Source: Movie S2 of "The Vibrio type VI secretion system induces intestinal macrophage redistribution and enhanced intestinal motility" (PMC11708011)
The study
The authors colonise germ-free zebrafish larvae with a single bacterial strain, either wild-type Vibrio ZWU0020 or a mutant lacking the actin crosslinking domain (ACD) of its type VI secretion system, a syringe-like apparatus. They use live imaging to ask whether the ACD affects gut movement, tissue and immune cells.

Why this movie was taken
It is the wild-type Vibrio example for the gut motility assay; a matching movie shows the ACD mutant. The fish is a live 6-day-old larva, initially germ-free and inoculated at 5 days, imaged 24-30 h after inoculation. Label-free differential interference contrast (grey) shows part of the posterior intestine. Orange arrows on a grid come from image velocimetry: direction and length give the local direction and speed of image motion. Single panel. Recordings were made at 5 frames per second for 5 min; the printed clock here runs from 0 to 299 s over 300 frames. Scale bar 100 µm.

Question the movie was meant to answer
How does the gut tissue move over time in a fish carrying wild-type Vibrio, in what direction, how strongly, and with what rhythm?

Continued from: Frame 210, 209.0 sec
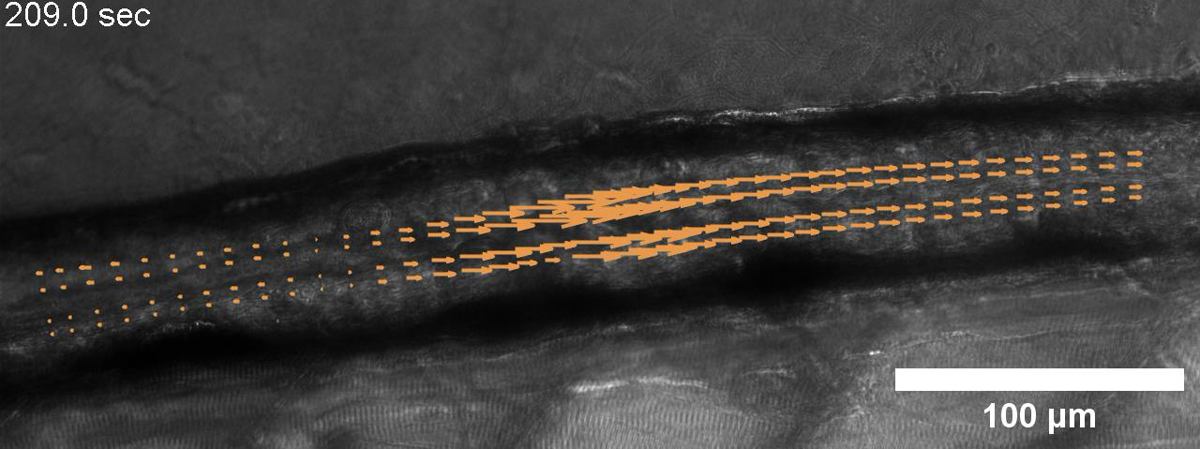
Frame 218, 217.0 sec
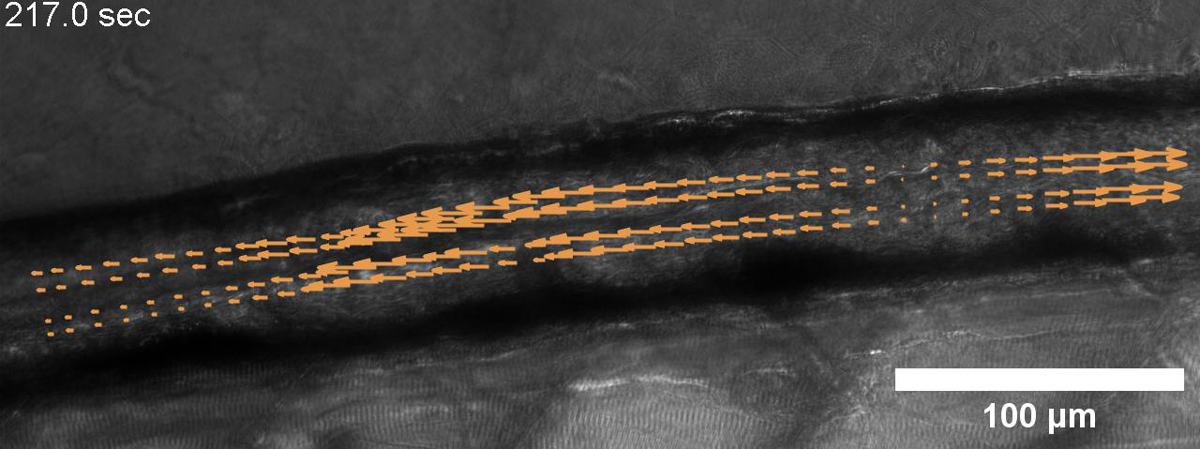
The gut carries this wave through mid-segment in jerks. The 209 s stroke almost stalls by 210 s, as at 103-104 s, then fires again at 211 s with similar strength around mid-segment. The divergence crosses there near 212 s, about 34 s after the last passage. Wall behind it slides back strongly at 213 s, but by 214 s nearly the whole segment surges forward, by up to 6-7 µm in one second, leaving only the trailing end drifting back. The back-slide returns by 216-217 s, compressing trailing wall while the leading end is driven forward.

Simple recoil does not explain this interruption; smooth muscle is probably contracting in bursts during the wave. A brief pull from contraction beyond the leading end could also add forward motion to the whole wall.

Because such a surge moves the zero-motion point without moving the contraction, my one-second speeds near 45 µm/s are unreliable; 212-217 s averages roughly 25 µm/s. Rapid reversals are also not confined to late in the cycle, as I had suggested.

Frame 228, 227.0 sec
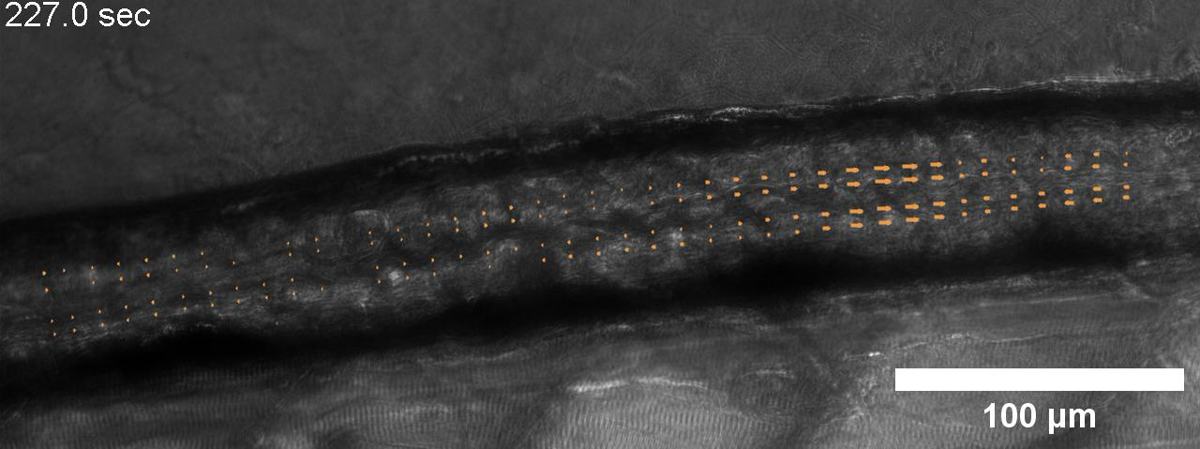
The gut ends this wave with rapid reversals, then stops almost abruptly. The divergent motion weakens by 219 s. At 220 s wall behind the leading stretch moves forward against back-sliding leading wall, compressing tissue between them. By 222 s nearly the whole segment slides back, strongest around mid-segment and at least as hard as at 217 s. Forward motion against leading wall returns at 223-225 s. By 227 s only a weak forward drift remains behind the leading end.

The forward surge and the back-slide that follows each shift wall by 5-6 µm in one second, and the backward strokes at 217 and 222 s, about 5 s apart, do not weaken. Passive recoil alone should fade, so smooth muscle is probably still contracting in bursts, perhaps partly beyond the leading end. The sudden quiet then suggests that the drive has stopped, with viscous tissue damping the motion.

If this lull lasts, it comes about 15 s after the wave crossed mid-segment, against 18-22 s in the two cycles before, so the contraction sequence is less fixed than I proposed, and rest alone may not explain the variable rhythm.

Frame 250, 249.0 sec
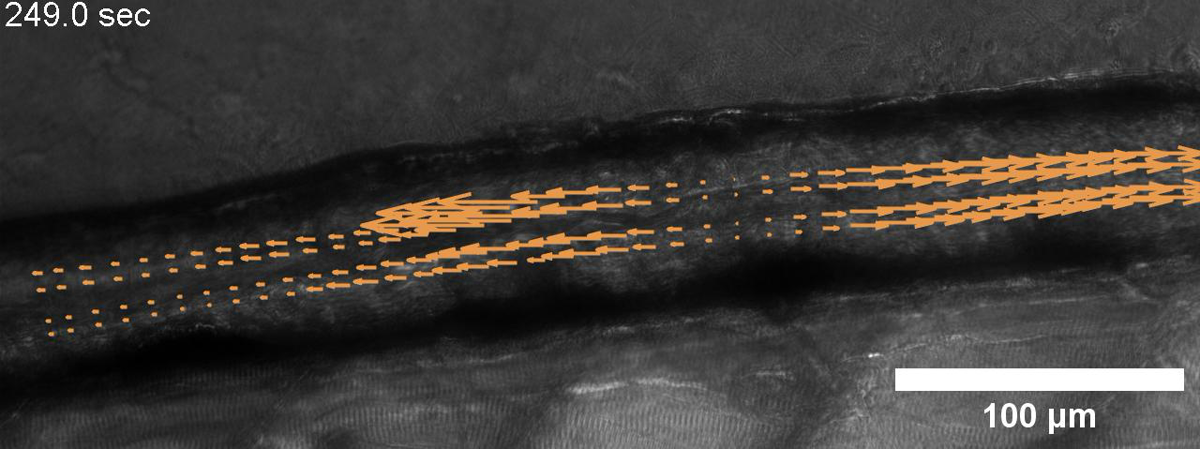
The gut confirms the lull, then sends another contraction wave through. From 228 to 232 s the mid-segment wall slips weakly back while the leading end drifts forward; a gentle forward drift involves the whole segment by 234-235 s and is strongest at the trailing end by 238 s, much like the drifts before earlier waves. The stroke itself starts at 239 s, driving the trailing half forward by up to 4 µm in a second, and its peak moves toward mid-segment by 241 s.

By 242 s wall in the leading half slides strongly back to meet forward-moving wall just past mid-segment. That compression zone advances about 110 µm by 245 s, roughly 35 µm/s, with a divergence behind it. Longitudinal muscle may be shortening ahead of the circular squeeze, or a separate contraction beyond the leading end may be pushing wall back.

The wave then turns jerky. The leading wall is driven forward at 246-247 s, much of the wall past mid-segment reverses at 248 s, and at 249 s wall on both sides moves away hard from a divergence only about 20 µm beyond its 245 s position. Contraction there is probably firing in bursts and intensifying, although growing back-slide could mask some forward travel.

The divergence crossed mid-segment between 242 and 245 s, about 30-33 s after the last passage. This cycle kept its usual length despite the early rest.

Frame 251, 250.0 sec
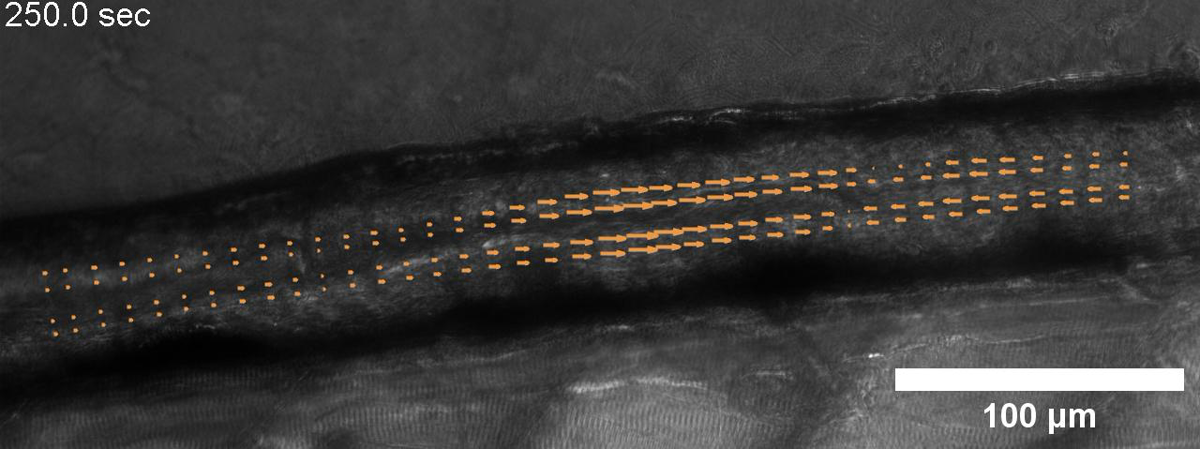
The gut wall reverses within a second, pulling back together the stretch that the contraction had just driven apart. At 249 s tissue slid hard away from a point past mid-segment. By 250 s the wall around and just past mid-segment moves forward while the leading stretch slides weakly back, so they meet about 40 µm ahead of the earlier divergence and compress the tissue there. Peak motion is only about a third of the preceding stroke, the trailing wall is almost still, and the trunk muscle does not move.

The weaker, roughly mirrored motion fits smooth muscle relaxing and stretched wall recoiling, more readily than the equally strong late surges at 151 and 222 s did. A short burst of longitudinal shortening at the meeting zone could look the same, and one reversal cannot separate them. Either way, the intensifying contraction I inferred at 249 s was probably a brief pulse, in keeping with the jerky strokes of earlier waves.

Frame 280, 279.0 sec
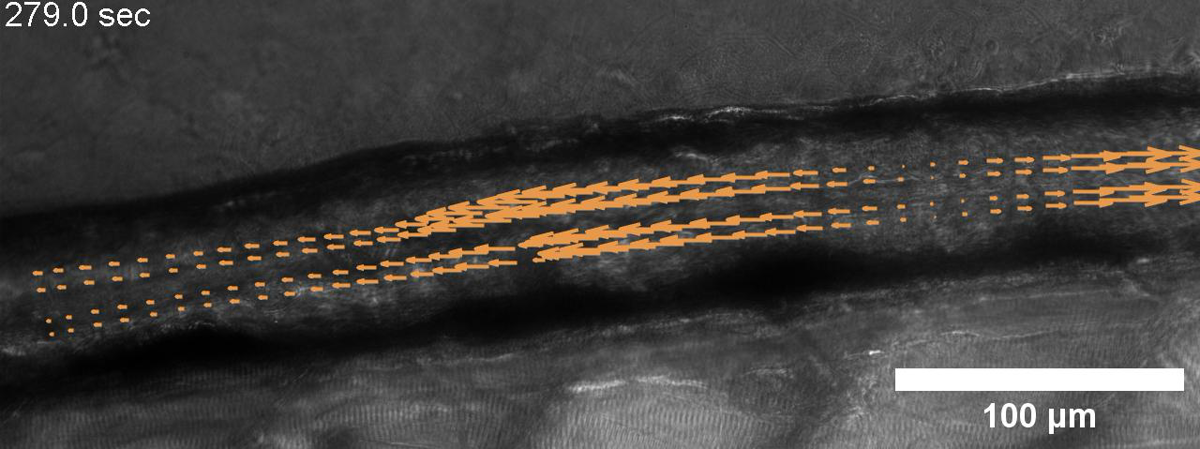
The gut runs down one contraction cycle, pauses briefly and sends another wave the same way. Rapid reversals come first: wall past mid-segment slides back at 252 s, surges forward at 253 s, slides back toward the leading end at 254 s, and drives forward again at 255-256 s, by up to 6 µm in a second. Such undiminished swings suggest repeated smooth muscle bursts. Nearly the whole segment then slides back from 258 to 263 s, before near stillness at 264 s. That lull comes about 20 s after the wave crossed mid-segment, much like most earlier cycles.

By 269 s wall from the leading end to well behind mid-segment slides back while the trailing end moves forward, so the whole-segment forward drift I described before earlier waves is not obligatory. Longitudinal muscle may be shortening ahead of the circular squeeze, as considered at 242 s, or a contraction beyond the leading end may be pushing back.

At 271 s a strong forward stroke jerks nearly the whole segment. At 274 s the divergence is close to mid-segment, and by 279 s it has advanced about 130 µm, roughly 26 µm/s. Back-slide and forward stroke are now both strong, stretching wall between them and compressing trailing tissue. This passage follows the last by 29-32 s. Since 40 s, passages have averaged about 33-34 s, supporting a recurring but variable pacemaker or neural drive.

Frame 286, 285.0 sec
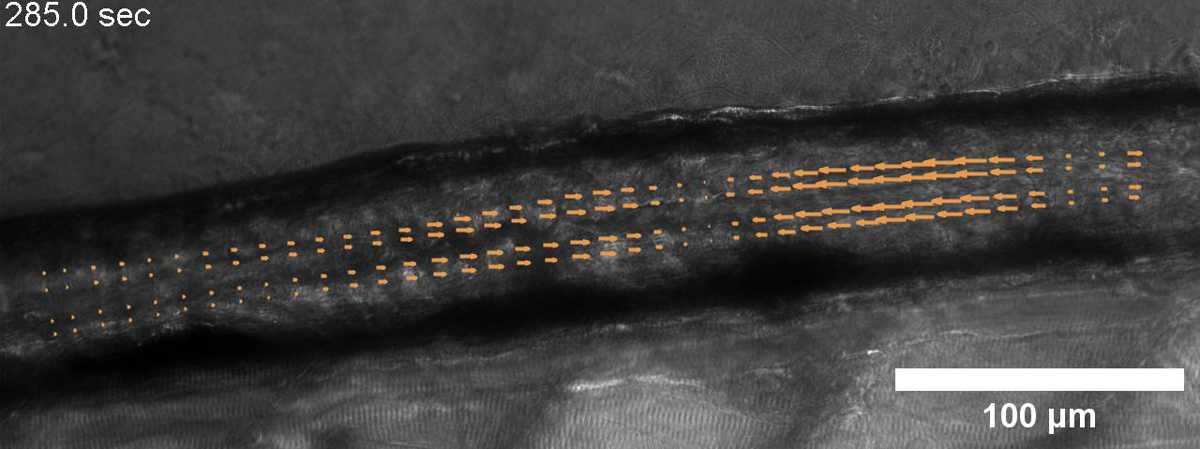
The gut carries this wave off the leading end of the segment, then jerks into the reversal that has followed earlier waves. The strong two-way stroke at 279 s weakens within a second or two, another brief pulse. The divergence hardly moves by 282 s and is gone at 283 s, when nearly the whole wall slides back, fastest from mid-segment to the leading end. That jump probably reflects back-slide overwhelming the forward motion, so it is not a wave speed.

By 284 s wall around and behind mid-segment surges forward about as hard as it had slid back, against leading wall still moving backward. The compression zone between them shifts some 30 µm toward the trailing end by 285 s. Smooth muscle is probably firing another burst, since recoil alone should be weaker, though longitudinal shortening at the meeting zone fits too.

Comparable reversals came roughly 6-11 s after the waves crossed mid-segment near 139, 178, 212 and 244 s. This after-wave sequence may therefore be fairly regular, even where the later rest is not.

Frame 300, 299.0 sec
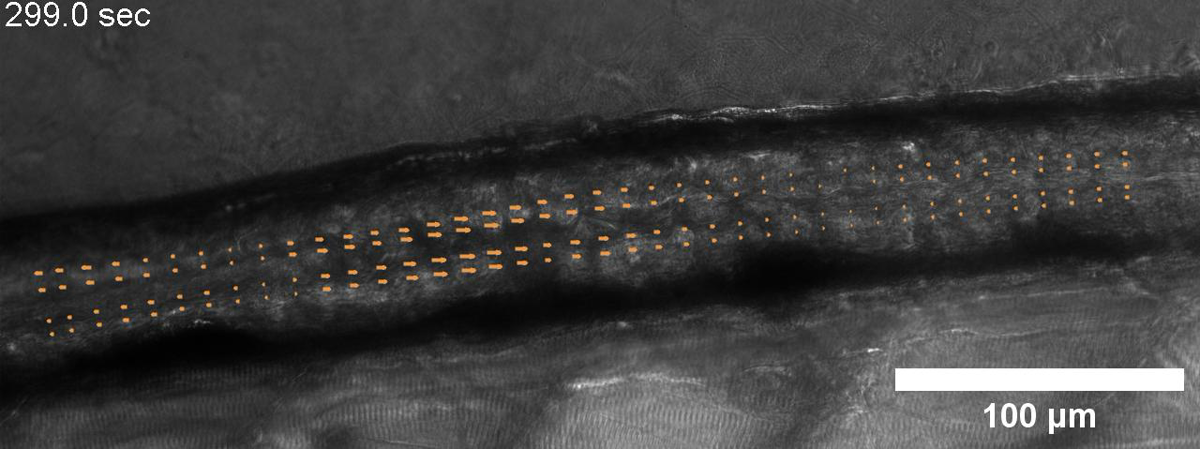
The gut closes this cycle with one more strong forward surge, rests only a few seconds, and is probably being tugged by the next contraction as the recording ends. By 287 s the wall that slid back at 285 s drives forward at least as hard, compressing tissue near the leading end. A non-decaying reversal again favours bursts of smooth muscle contraction over simple recoil. Weak back-slide at 290 s fades to near stillness at 292-294 s, about 18-20 s after the wave crossed mid-segment, much like most earlier lulls.

By 297 s the whole segment drifts forward, most behind mid-segment; by 299 s the drift persists mainly there and leading wall is almost still. Similar drifts preceded earlier waves, but no new wave front is established.

Over five minutes, waves recur about every 33-34 s in one direction, each with jerky reversals and a variable pause. This single wild-type fish cannot show what the ACD contributes.

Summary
The larval posterior intestine is a muscle-wrapped epithelial tube; in other work, enteric neurons and interstitial cells of Cajal coordinate its contractions. Here, contraction waves recur throughout the five minutes. At 0 s the wall is already being driven apart, and the next stroke starts at 36 s. Zones of diverging motion cross mid-segment near 1, 40, 74, 109, 139, 178, 212, 244 and 274 s, always toward the same end. Wall ahead is usually driven forward while wall behind slides back, probably through circular squeezing, perhaps with longitudinal shortening. Many waves are followed by rapid reversals: 86-88, 146-151, 186-191, 220-225, 250-256 and 283-287 s. Several do not weaken, so repeated muscle bursts are more likely than passive recoil alone. The wall then nearly stops, for example near 25, 63, 98, 157-164, 200-202, 227, 264 and 292-294 s. Weak forward drift often precedes the next wave, and reappears at 296-299 s. Trunk muscle stays still, placing this movement in the gut.

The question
The movie answers this largely. The rhythm is clear: nine crossings come every 34 s on average, with intervals of roughly 30-39 s. Waves travel one way along the gut axis, at about 33-43 µm/s in the first six and 21-26 µm/s in the last three, where jerky motion blurs the estimate; the wall itself moves both ways. Tailward travel is likely but unmarked; in 7-day larvae, contractions in the mid-intestine and most of the posterior intestine travelled only tailward, with mixed directions at the rectal end (PMC11611181). Forward strokes typically shift wall by 4-9 µm in one second, strongest near 139 and 177 s, whereas near 104, 227 and 299 s it barely moves. Displacement is not contraction force. One wild-type fish, without the mutant or a germ-free control, cannot show a bacterial or ACD effect.

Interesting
1. Strong reversals about 1-5 s apart follow several waves (146-151, 220-225, 252-256 s). At 220-223 s the wall shifts 5-6 µm each way, but the 189 s back-stroke moves it less than 2 µm. They could be muscle bursts nested within the slow cycle, mixing contents more than propelling them. I am moderately confident they are active; contractions outside the view could contribute. With one printed frame per second, still faster swings would be missed. Image smooth-muscle calcium alongside motion at the full 5 frames per second, and track luminal beads.

2. Some waves make a false start: a strong forward stroke nearly stops, then fires again 2-4 s later (103 then 107, 173 then 176, 209 then 211 s). The first contraction may fail to propagate until neighbouring muscle recovers, or the drive may come in bursts. Confidence is moderate for the pattern, low for its cause. Image muscle and enteric neuron calcium together over these few seconds, and trigger contractions optogenetically at chosen phases.

3. Much of the segment drifts forward before several waves (167-170, 206, 234 s), but by 269 s most of the wall slides back instead. The drift may be mechanical pulling or pushing from approaching contraction, or early longitudinal shortening. Confidence is moderate for the pattern, low for its cause. Image a longer gut stretch with muscle calcium, and repeat while blocking enteric neurons.

